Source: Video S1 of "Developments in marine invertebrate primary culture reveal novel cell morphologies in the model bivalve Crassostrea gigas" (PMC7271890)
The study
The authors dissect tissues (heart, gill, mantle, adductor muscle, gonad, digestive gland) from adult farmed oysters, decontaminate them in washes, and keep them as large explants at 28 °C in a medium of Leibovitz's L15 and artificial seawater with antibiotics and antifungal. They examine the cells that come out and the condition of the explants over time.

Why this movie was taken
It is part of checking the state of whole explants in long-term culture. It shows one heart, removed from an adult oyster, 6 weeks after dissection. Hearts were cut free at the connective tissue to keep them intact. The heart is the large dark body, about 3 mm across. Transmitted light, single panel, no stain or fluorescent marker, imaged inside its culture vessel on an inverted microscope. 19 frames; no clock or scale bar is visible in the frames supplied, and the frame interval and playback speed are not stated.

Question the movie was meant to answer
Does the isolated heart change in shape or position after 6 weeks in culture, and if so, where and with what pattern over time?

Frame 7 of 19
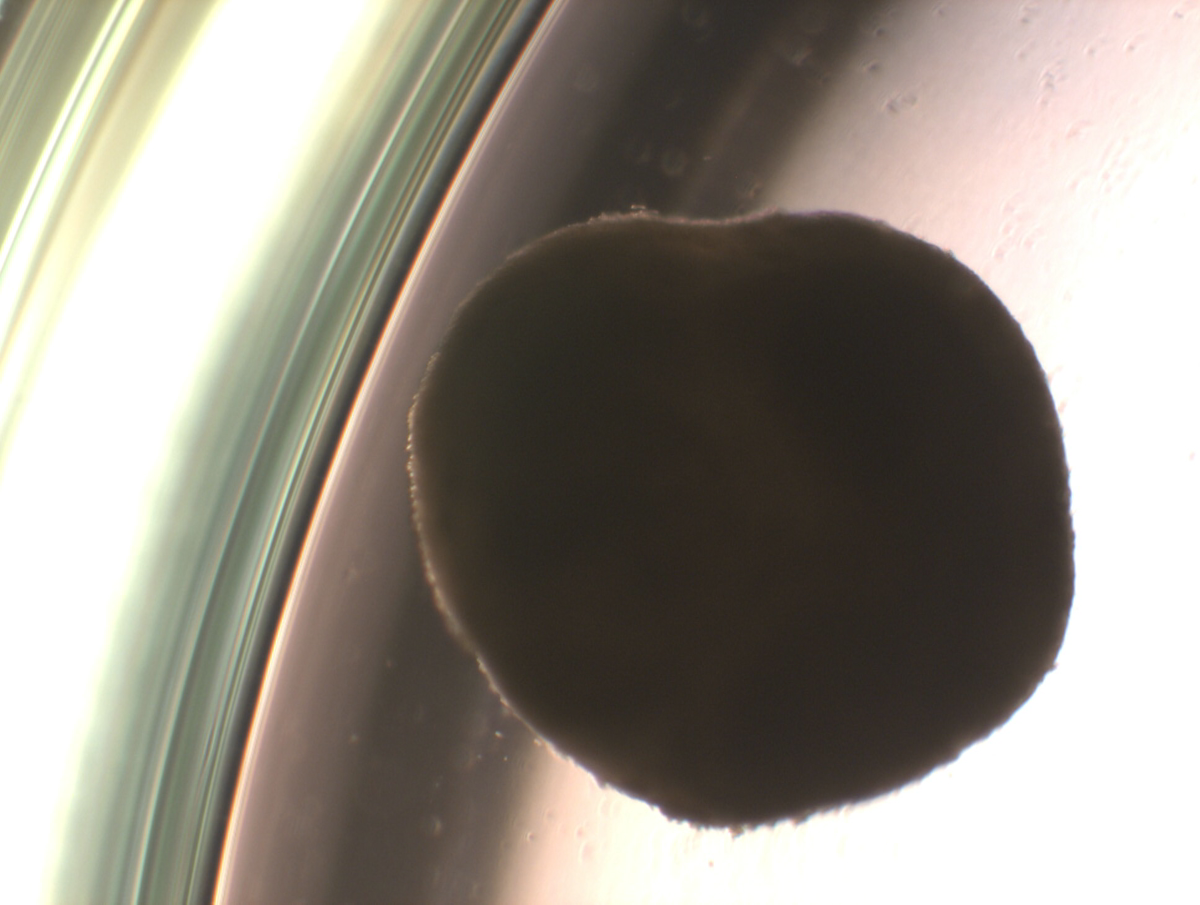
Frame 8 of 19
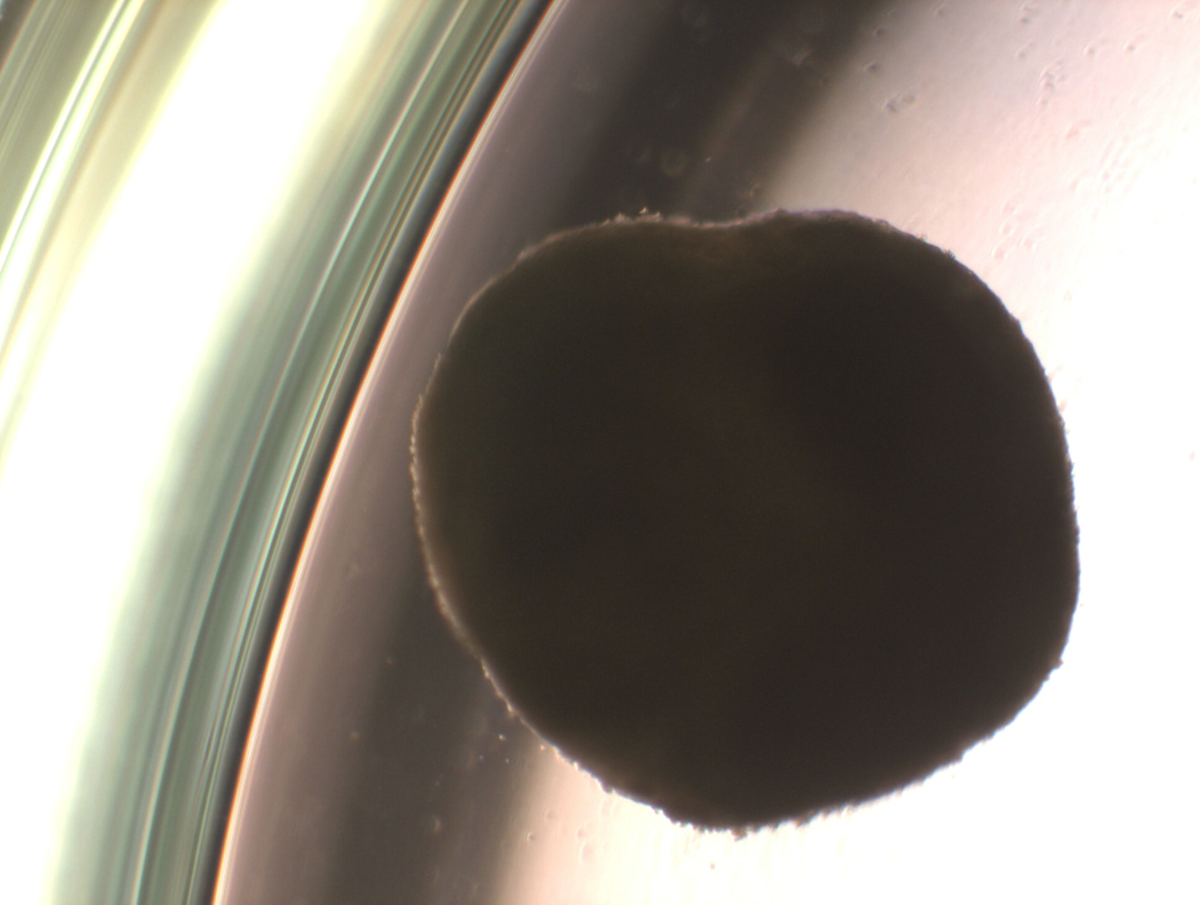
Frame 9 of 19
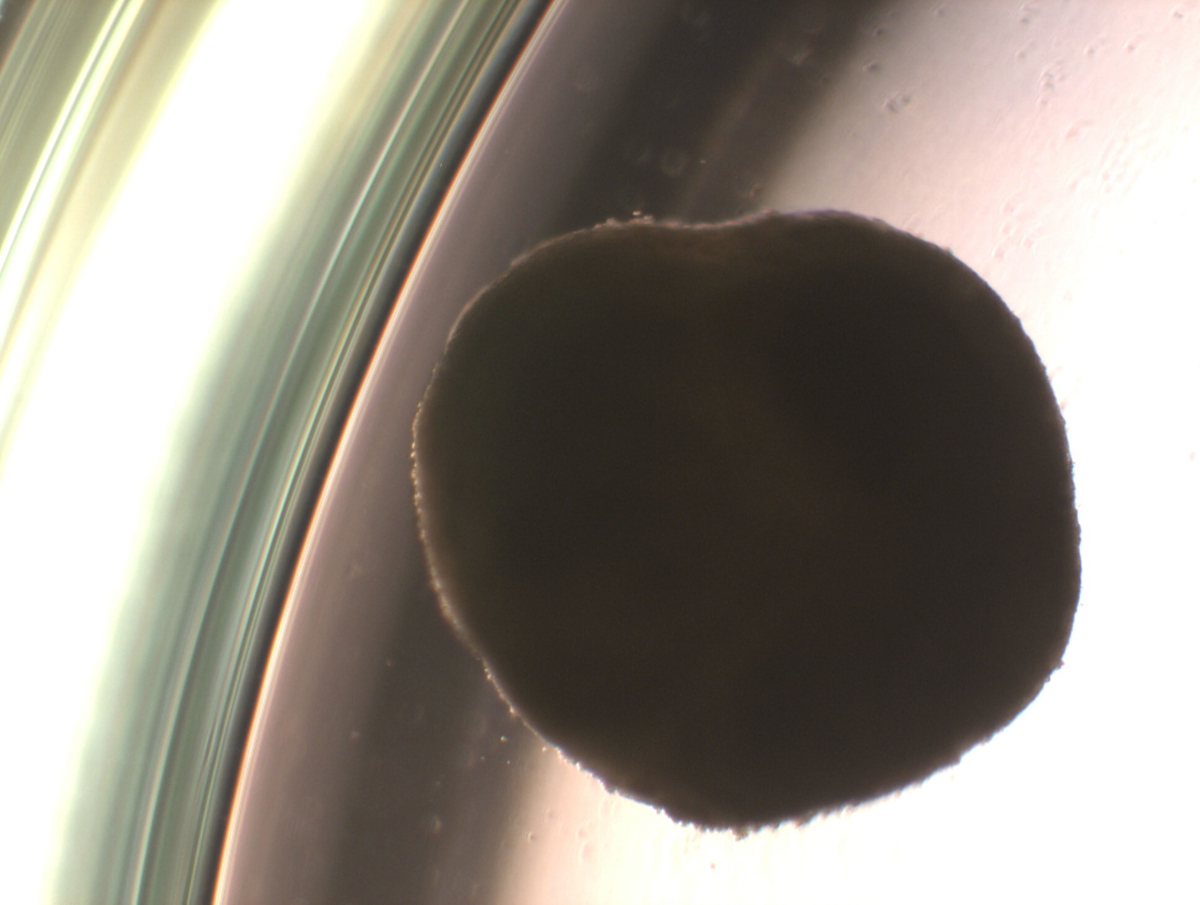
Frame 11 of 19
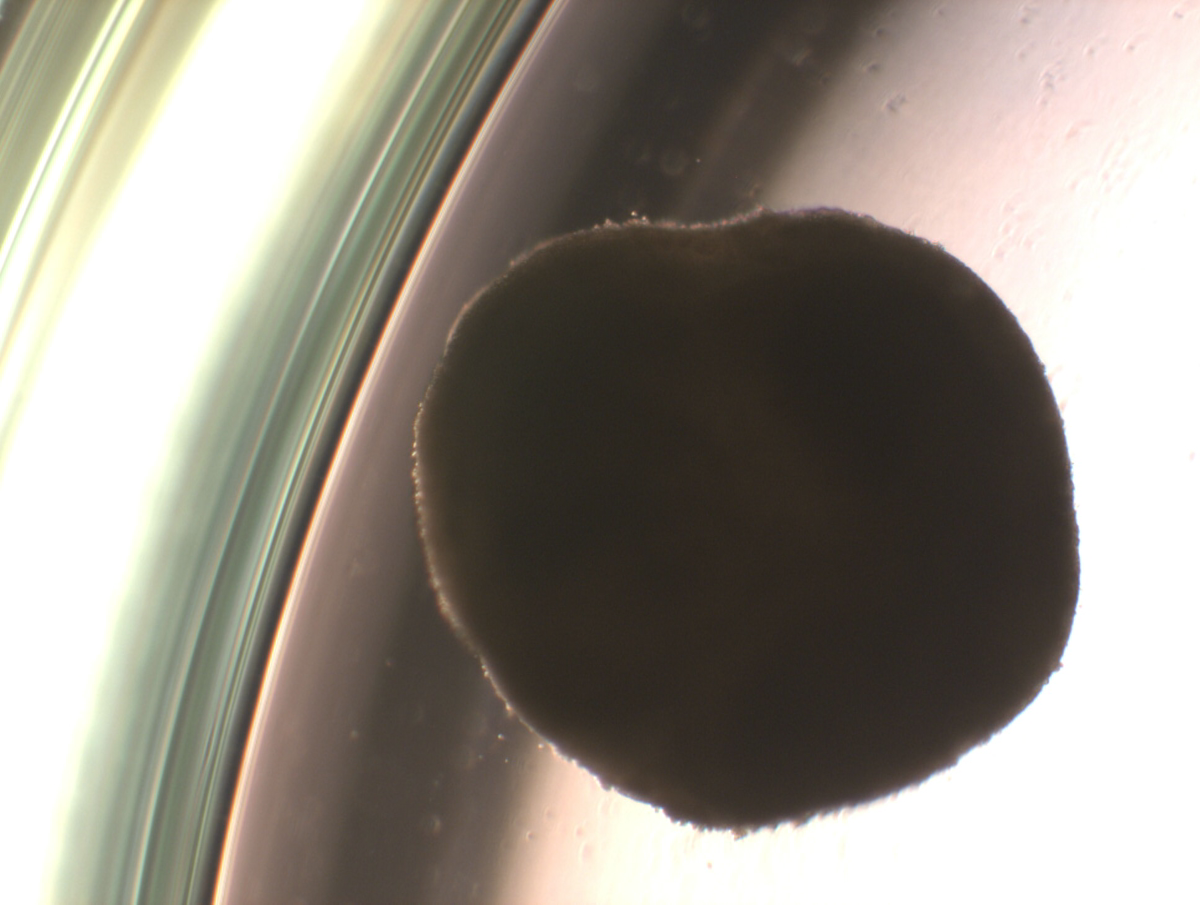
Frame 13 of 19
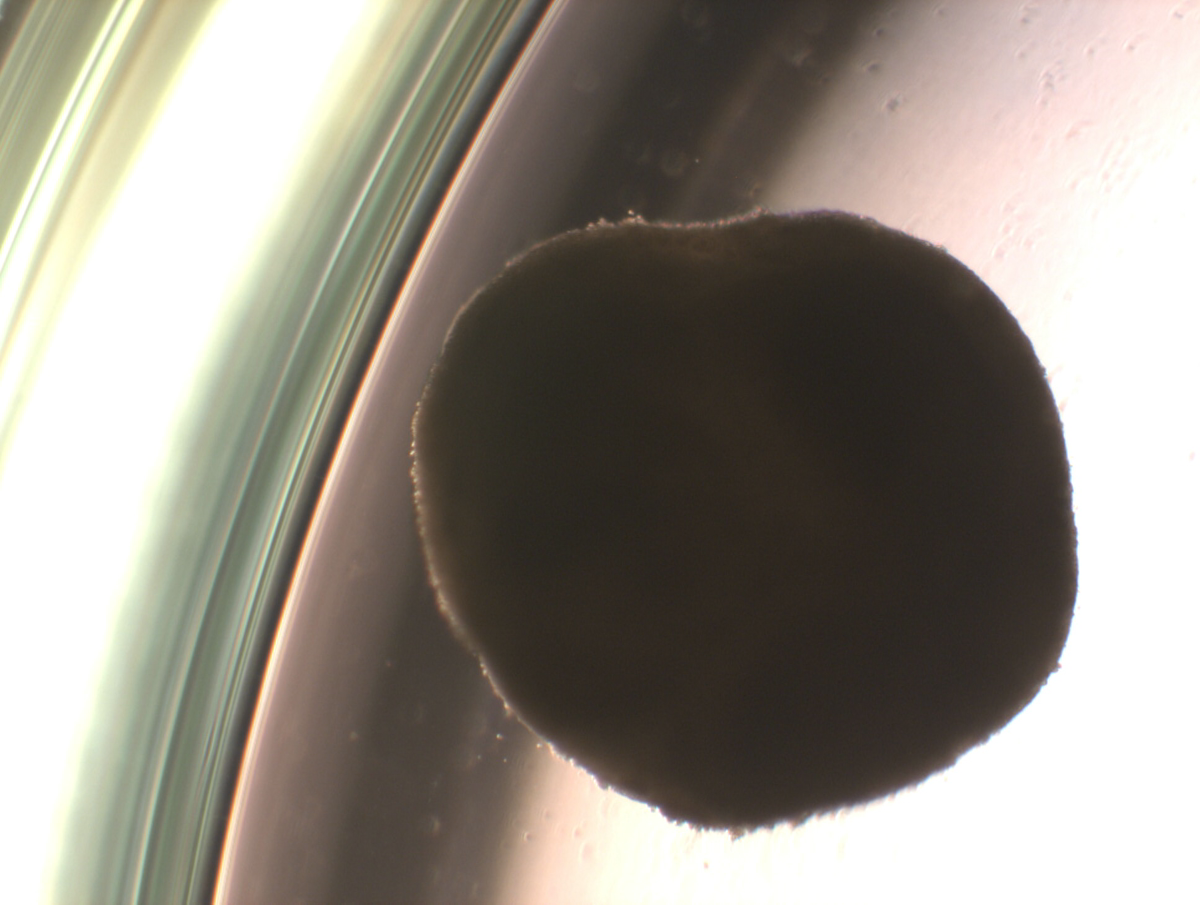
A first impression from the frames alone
An isolated oyster heart makes two matching fast strokes six weeks after dissection. Seen: frames 7 and 19 both blur most of the border while the vessel wall and floor stay sharp. The shoulder granules smear in the same direction over about the same distance, and a slow near-complete relaxation lies between. Known: bivalve hearts are myogenic and can beat without ganglia. Inference: some muscle cells still have coupled excitation, calcium handling and ATP at six weeks. This answers the movie's question, but only one full interval is recorded.

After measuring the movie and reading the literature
Oyster heart still beats after six weeks
One Pacific oyster heart kept in a dish for six weeks gives one complete fast twitch with a slower recovery and then starts a very similar twitch 12 frames later, which fits the beating its authors already reported.

No dead heart, no drug test and no clock accompany this movie, so the cause of the motion cannot be tested directly. What is recorded is one heart, one complete stroke and the start of one more.

That much is real. In frames 7 and 19 the border of the explant blurs while the vessel wall and floor neither blur nor shift. Bright granules on the shoulder beside the indentation streak in the same direction both times. The streak lengths agree only roughly, 16 and 10 px at the shoulder and 12 px in both at the notch. The stroke spans frames 7-9: the shoulder travels 12-16 px, up to about 70 um, and the right edge about 6 px. The right edge then drifts back over nine frames. The shoulder overshoots leftwards by about 4 px before returning, so recovery is not a simple relaxation everywhere. Frame 18 nearly regains frame 6, and frame 19 resembles frame 7 far more than frame 7 resembles frame 8 (rms 5.7 against 23.3). Frames 1-6 retrace a late recovery, implying an earlier beat before recording.

Every pair of frames carries independent noise, so the clip is not looped. The blur is directional, not a focus change. The measurement that most weakens the reading is a whole-body fit: a shift and rotation account for 70% of the motion in frame 8 and 72-84% in frames 9-14. The explant therefore mostly shifts and tilts. It also changes shape: points on the left border and shoulder separate by 6-8 px at the stroke and then come 3 px closer than at rest. Out-of-plane tilt may supply part of that, and passive rocking is not formally excluded.

A heart that jerks quickly, recovers slowly and repeats at the same place in a still dish is best explained by living muscle contracting, about 94%. Coupled excitation, calcium handling and ATP are reasonable inferences from established physiology, but nothing here measures them. The day-1 movie is sampled too slowly to show beats.

None of this is new. The source abstract reports whole hearts contracting rhythmically for up to eight weeks, the Results cite this video, and its legend states rhythmic contraction at six weeks. The figures and heart supplements opened plot no motion. A later study of European flat oysters reports hearts beating for up to nine months, with measured rates. What remains is a displacement trace of a single beat. Unequal motion around the border might mean uneven contraction, but tilt could give the same picture.

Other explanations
1. Stage, dish or camera jolt: wall and floor move 0.00 px; under 1%. 
2. A passive explant rocked by the medium or an external vibration: now about 4%. For it: 70-84% of the motion is rigid and the shoulder overshoots. Against: residual deformation at the stroke, a fast-out slow-back course, and a repeat at the same spot in the same direction. Free debris could not be tracked well enough to test medium flow (floor patches mostly within about 1-3 px with unstable sub-patches), so it is not formally excluded. 
3. Looped or spliced clip: excluded by independent noise. 
4. Refocusing: dish stays sharp and granules are streaked, not rounded; isotropic defocus fits 7.0 against 4.3-4.6 for a streak; under 1%. 
5. Cilia moving the explant: unlikely to give a sub-frame twitch (inference); under 1%. Cilia do grow on cultured Ostrea hearts.

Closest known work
PMC7271890 (opened): same movie, same claim, not quantified. 
PMC13578407 (opened), nearest independent-species result: Ostrea edulis whole hearts contract rhythmically for up to nine months, with rates before and after media change (1.82 +/- 2.09 and 13.90 +/- 5.10 bpm after day 14; n = 5 explants). Same phenomenon, longer and quantified; it differs in species and in giving rates rather than a displacement curve in the passages read. It cites the PeerJ paper for eight weeks, and beating heart-derived cultures in Magallana bilineata, Meretrix lusoria and Pecten maximus (not opened). Left as new: only the displacement trace of one beat.

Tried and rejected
Projected area as a contraction measure: no usable signal. My first rigid test fitted only the right and lower contour and predicted -1.5 px at the shoulder against +16 tracked; that overstated the case against rigid motion, and the fit including shoulder and left border explains 70-84%. An eight-patch fit had already hinted at this (residual 1.8 of 5.1 px in frame 9). Patches on smooth edges (crest, upper right, a lower-right bump) cannot report motion along the edge or were unstable and were not used. Streak model without dwell gave unreliable lengths for frame 19. S2 edge as a beating control: sampled too slowly, threshold trace noisy.

